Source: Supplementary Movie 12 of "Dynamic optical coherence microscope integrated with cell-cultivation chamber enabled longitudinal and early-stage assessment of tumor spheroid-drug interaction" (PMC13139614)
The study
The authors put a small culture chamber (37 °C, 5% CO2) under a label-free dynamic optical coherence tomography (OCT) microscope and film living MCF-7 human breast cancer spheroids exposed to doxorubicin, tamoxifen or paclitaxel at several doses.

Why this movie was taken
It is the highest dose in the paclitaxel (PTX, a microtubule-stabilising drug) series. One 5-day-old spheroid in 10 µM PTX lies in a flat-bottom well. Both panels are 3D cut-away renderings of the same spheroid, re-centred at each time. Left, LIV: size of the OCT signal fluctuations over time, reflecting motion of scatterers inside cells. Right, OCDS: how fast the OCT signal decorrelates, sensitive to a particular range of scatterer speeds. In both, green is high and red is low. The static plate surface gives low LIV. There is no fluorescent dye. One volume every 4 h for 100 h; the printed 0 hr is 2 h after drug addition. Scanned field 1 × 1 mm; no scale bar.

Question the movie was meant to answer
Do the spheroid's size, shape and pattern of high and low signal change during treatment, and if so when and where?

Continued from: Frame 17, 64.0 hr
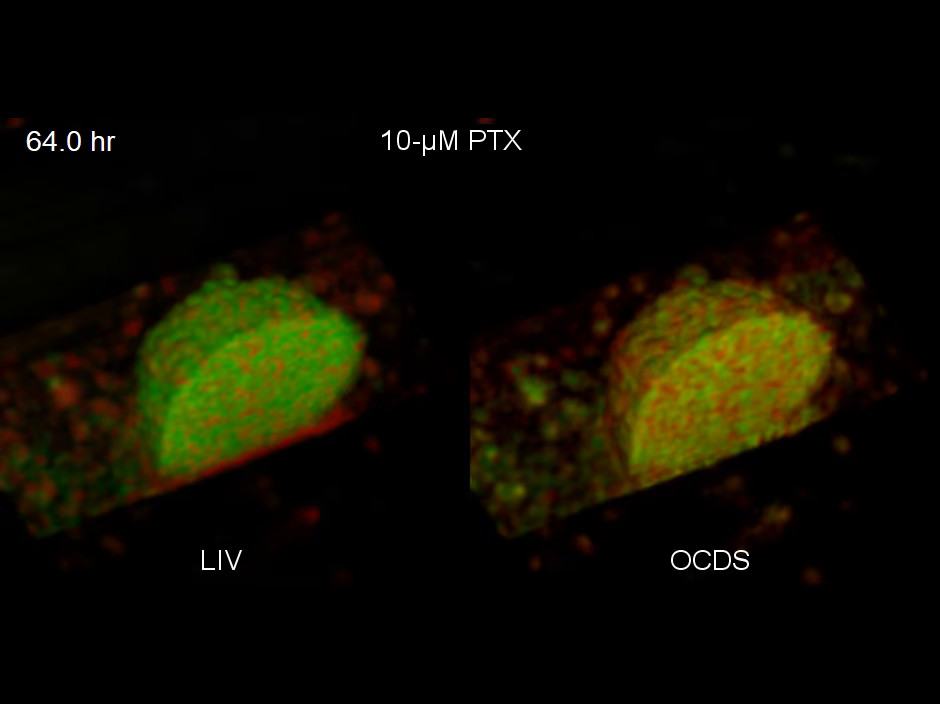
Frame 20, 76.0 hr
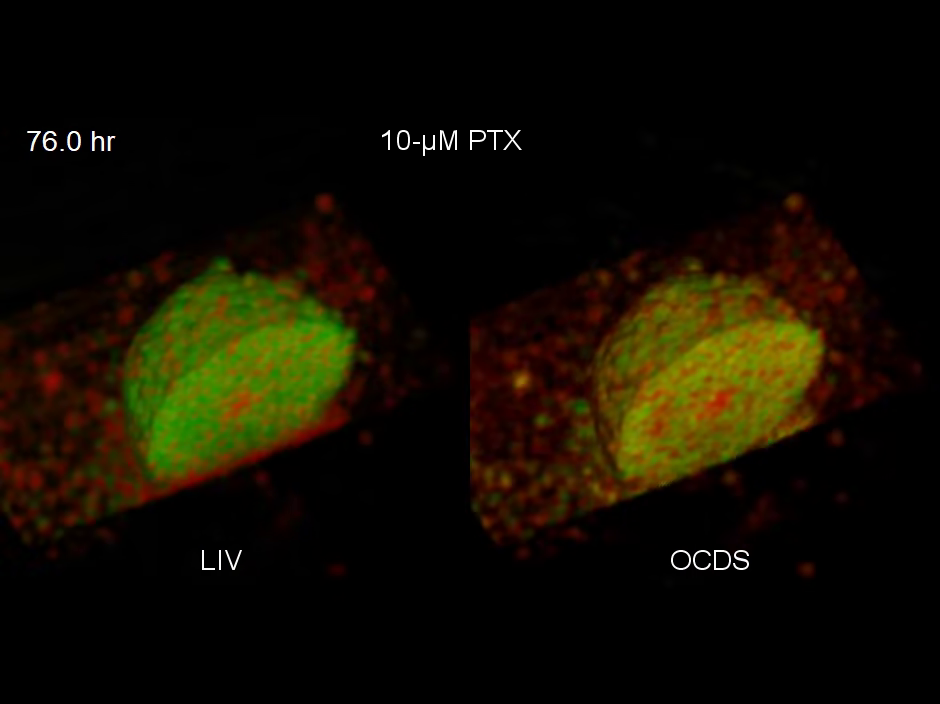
At 78 hours in drug, the spheroid remains cohesive and most of its cells still move internally, and its low-motion centre is visible again. A small, ragged patch low in both LIV and OCDS lies where the core used to be. It was at most faint at 68 hr and is obvious only at 76 hr, when more of the dome lies behind the cut, so an off-centre section best explains its absence. The core is no larger than early on, so death is not visibly spreading outward.

The two measures diverge on the outer dome: OCDS has recovered much of its 64 hr dip, whereas low-LIV specks there have become more numerous. Surface cells therefore still look unevenly affected, but the OCDS dip alone should not be read as steady, progressive slowing.

Many of the surrounding bodies lost their higher OCDS by 68 hr, and most are now low in both measures. Shed cells dying and becoming inert could do this, but so could static debris or the plate showing more strongly. The spheroid's long axis stays about 5% below its 36–48 hr values, which fits halted growth with slight shrinkage, though not a collapse.

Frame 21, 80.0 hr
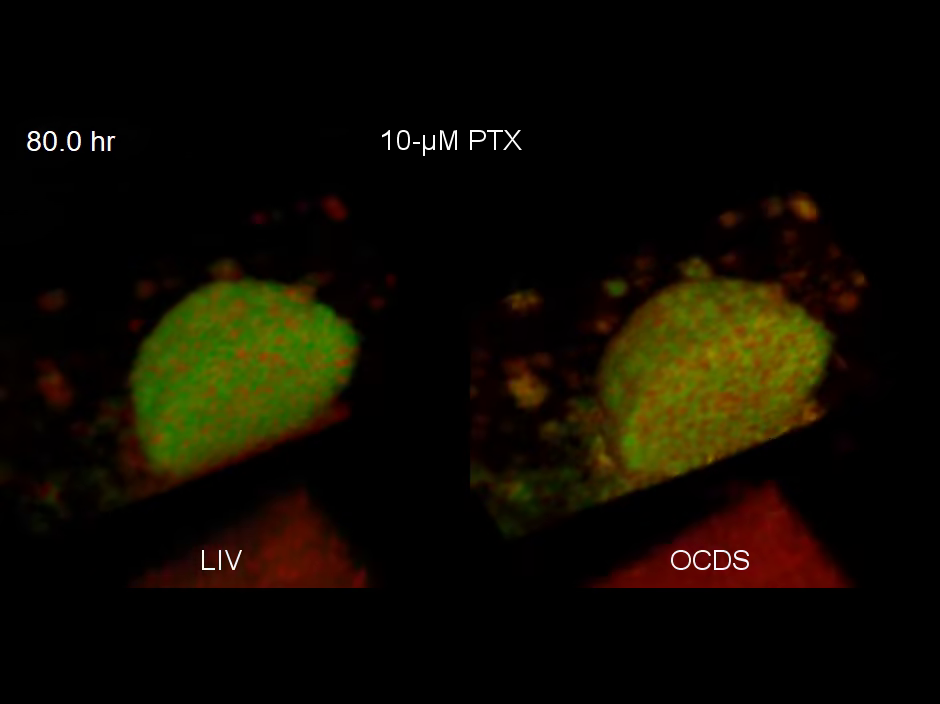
At 82 hours in drug, the spheroid remains a cohesive mass with active cytoplasm, while slowed sites stay finely scattered among moving cells. LIV is still high across most of the cut face, but low specks are somewhat more numerous throughout it than at 76 hr. OCDS keeps about the same overall level; it looks duller because the whole volume is rendered more dimly, and it is more evenly mottled because the core is not in view. This fits cells affected to different degrees, but a single step of this size is within earlier fluctuations.

The low core is absent again, and less dome lies behind the cut, so a section missing it remains likelier than revived cells. The same shift could explain the slightly lower profile.

Fewer, larger bodies now surround the spheroid, several with moderate OCDS but low LIV. They may be clumps of shed cells or debris. Because the dense speckling vanished as the plate came to be rendered as a separate sheet, I probably gave too much weight to shed cells in the crowd of bodies at 64–76 hr. The body atop the dome persists, with lower LIV, possibly from cells slowing there; a second, smaller body stands beside the dome.

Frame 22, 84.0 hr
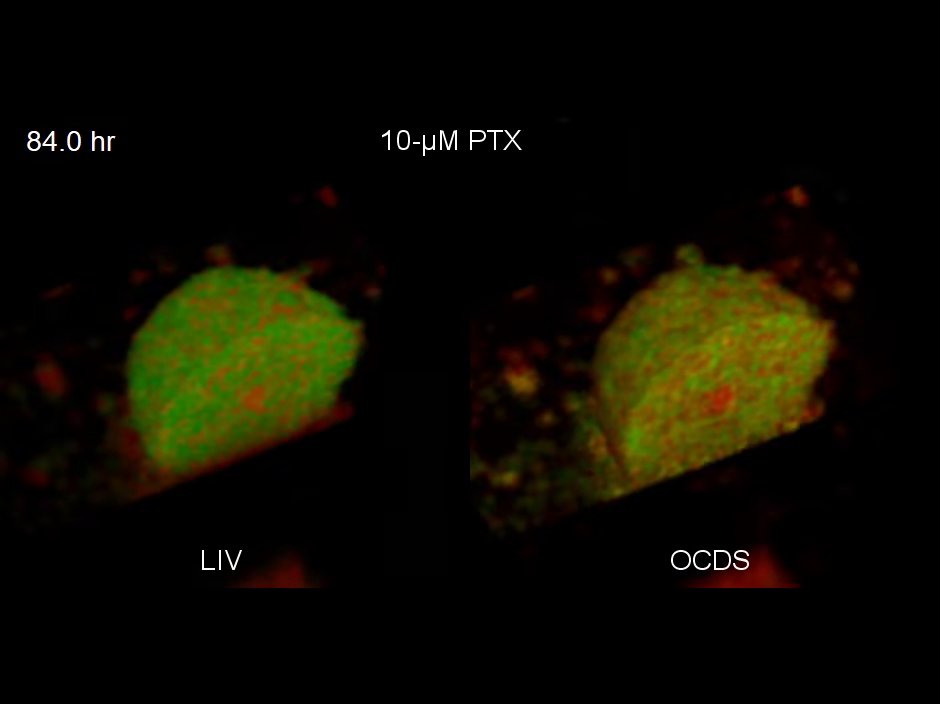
At 86 hours in drug, the spheroid is still a cohesive, internally active tissue that contains a small, slow centre. A compact patch low in both LIV and OCDS is back at the core's usual place, with more of the dome again behind the cut. The core has now vanished and returned with the section twice since 60 hr, so its cells most likely stayed slow throughout. It is no larger than early on, so 10 µM paclitaxel has not visibly produced a spreading dead centre.

Around it, LIV stays high between fine low specks, and OCDS remains mixed at the same overall level as at 80 hr. Low-LIV specks are again frequent on the outer dome, whose OCDS is less affected, consistent with unevenly injured cells, though arrest or death cannot be identified.

The dome is slightly taller and its edge more jagged, so the lower profile at 80 hr was probably a cut effect. Loosening surface cells could roughen the edge, but none is seen detaching. The surrounding bodies are fainter, as is the plate, so they say little about shedding.

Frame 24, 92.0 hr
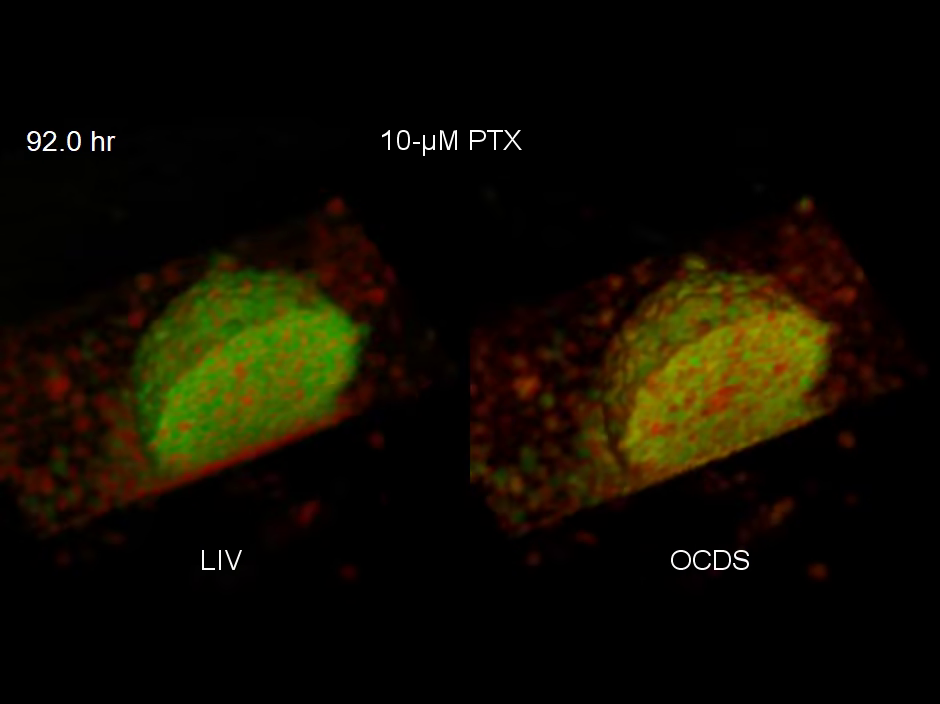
At 94 hours in drug, the spheroid remains cohesive and internally active, but its centre now looks different in the two measures. The core broadens somewhat in OCDS at 88 hr. By 92 hr it has no distinct LIV patch, yet a ragged low-OCDS patch of about its usual size still lies there. Scatterers in the centre may thus still fluctuate, but outside the speed range OCDS favours. In other MCF-7 spheroids, low OCDS at the centre went with very fast decorrelation, suspected to reflect cells in the process of necrosis [PMC10505213]; that is possible here but untested. Elsewhere, high LIV persists between coarser low specks, so neighbouring cells probably differ in activity, as uneven paclitaxel injury would predict.

Less of the dome lies behind the cut than at 84–88 hr, a position in which the core was faint or absent at 64–72 hr. That its low-OCDS patch is still plain suggests real change around the core, though an irregular core could do the same.

The outer dome looks more ridged, perhaps from rounded or loosened cells, but its relief is also rendered more strongly here. Many low-LIV bodies reappear along with the plate. Some may be dead shed cells, but their abrupt return follows the rendering and does not show a burst of shedding.

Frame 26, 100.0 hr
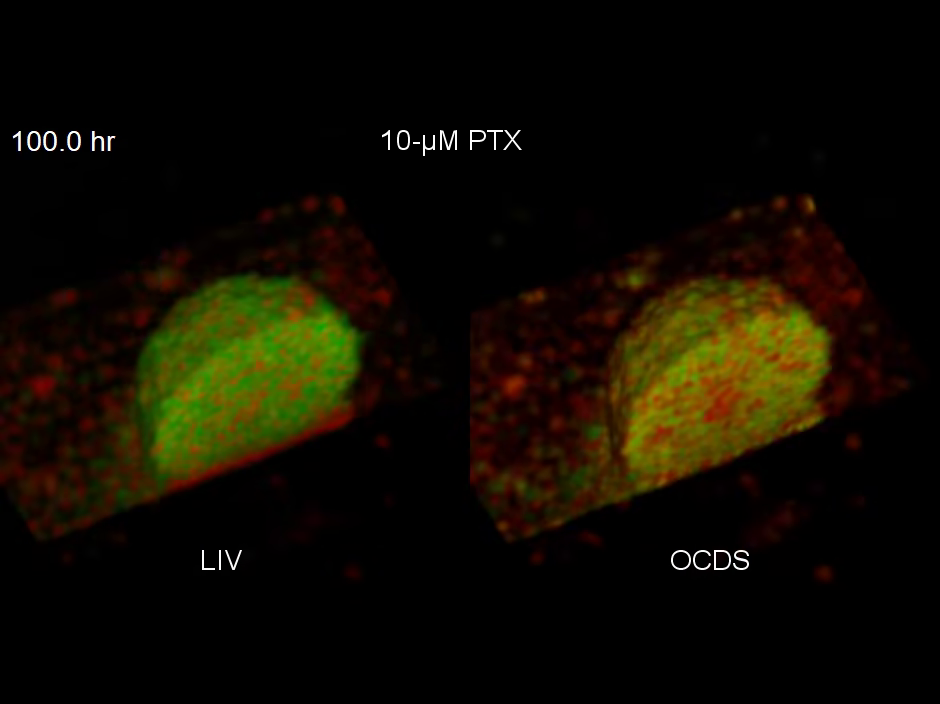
At 102 hours in drug, the spheroid ends the recording cohesive and with active cytoplasm, but low OCDS has widened around its centre. At 96 hr the core returns in LIV at a modest size, whereas its low-OCDS patch is ragged and roughly one and a half to two times its 84–88 hr area, and low-OCDS patches elsewhere on the cut face are the most widespread so far. By 100 hr the LIV patch has again dispersed into fine low specks, while the low-OCDS zone stays broad even though little dome lies behind the cut, a position that hid the core at 64–72 hr. A shifted section alone therefore explains this poorly. Cells around the core may have slowed, or their contents may move faster than OCDS can follow as they break down; starvation, drug injury or both could be responsible.

High LIV persists between the specks, consistent with injured or arrested cells among active neighbours, and sustained motion does not prove proliferation. The cut spheroid's long axis is about 6% below its 36 hr peak, so growth has stopped and slight shrinkage is likely, without collapse.

The body atop the dome has gone. It may have detached between scans, but a similar body already stood beside the dome from 80 hr, so the one there now need not be the same.

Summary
MCF-7 cells form an adherent ball fed by diffusion, and ATP-driven transport and cytoplasmic agitation move the scatterers that produce LIV and OCDS. Paclitaxel stabilises microtubules, which in other work stalls mitosis and can alter transport. At 0 hr (2 h in drug), the tissue was smooth and active in both measures around a small, slow centre, probably starved or dying cells formed before treatment. OCDS fell first, visibly by 20 hr, and kept drifting down, while LIV stayed high until about 48 hr and then became increasingly specked, on the outer dome as well as inside. The cut spheroid's long axis grew about 15% by 36 hr, stopped, and was about 5% below that peak from 52 hr on, as its surface roughened. Through 88 hr the core vanished and returned largely as more or less of the dome lay behind the cut. At 96–100 hr its low-OCDS zone was clearly broader. The tissue ended cohesive and active.

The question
Largely answered. Size: growth ends at about 36 hr, with slight narrowing from 52 hr. Untreated spheroids in the study's companion movies keep growing, their long axis increasing by about a third over the same time. Shape: the surface becomes bumpy, most clearly from 44–56 hr, without collapse or fragmentation; untreated surfaces stay smoother. Pattern: outside the core, low-OCDS patches grow from almost none at 0 hr to about a tenth of the cut face by 40 hr and about a third by 96–100 hr. In one untreated spheroid they stay near absent until about 70 hr. LIV falls in untreated spheroids too, but less. An untreated spheroid also forms a low-OCDS core by 88–100 hr, so the late central change need not be a drug effect. These are estimates from renderings of single spheroids, and volume was not measured.

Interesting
First, OCDS fell, clearly by 20 hr, while LIV stayed high. Microtubule bundling may have shifted organelle speeds out of the OCDS-sensitive range, and suppressed microtubule dynamics has been proposed to lower both measures [PMC10505213]. I am fairly confident of the early, scattered OCDS drop, not of its cause. Organelle tracking with tubulin labelling, compared with untreated and nocodazole-treated spheroids, would test this.

Second, at 100 hr low OCDS was broad at the centre although the LIV patch had dispersed. Dying cells may fluctuate too fast for OCDS, as suspected for necrotic MCF-7 centres [PMC10505213]; loss of the core from both measures by day 6 of paclitaxel is also reported [PMC10858208]. I am moderately confident of the widening. Faster sampling, fixed-plane reslicing and viability and caspase staining would decide.

Third, slow sites appeared in the well-supplied outer tissue as growth stopped and the surface roughened. Cells may have responded individually, through arrest, abnormal exit or death. I am moderately confident of the pattern and unsure of the fates. Matching OCT to histone-reporter imaging, phospho-histone H3 and caspase staining would test this.

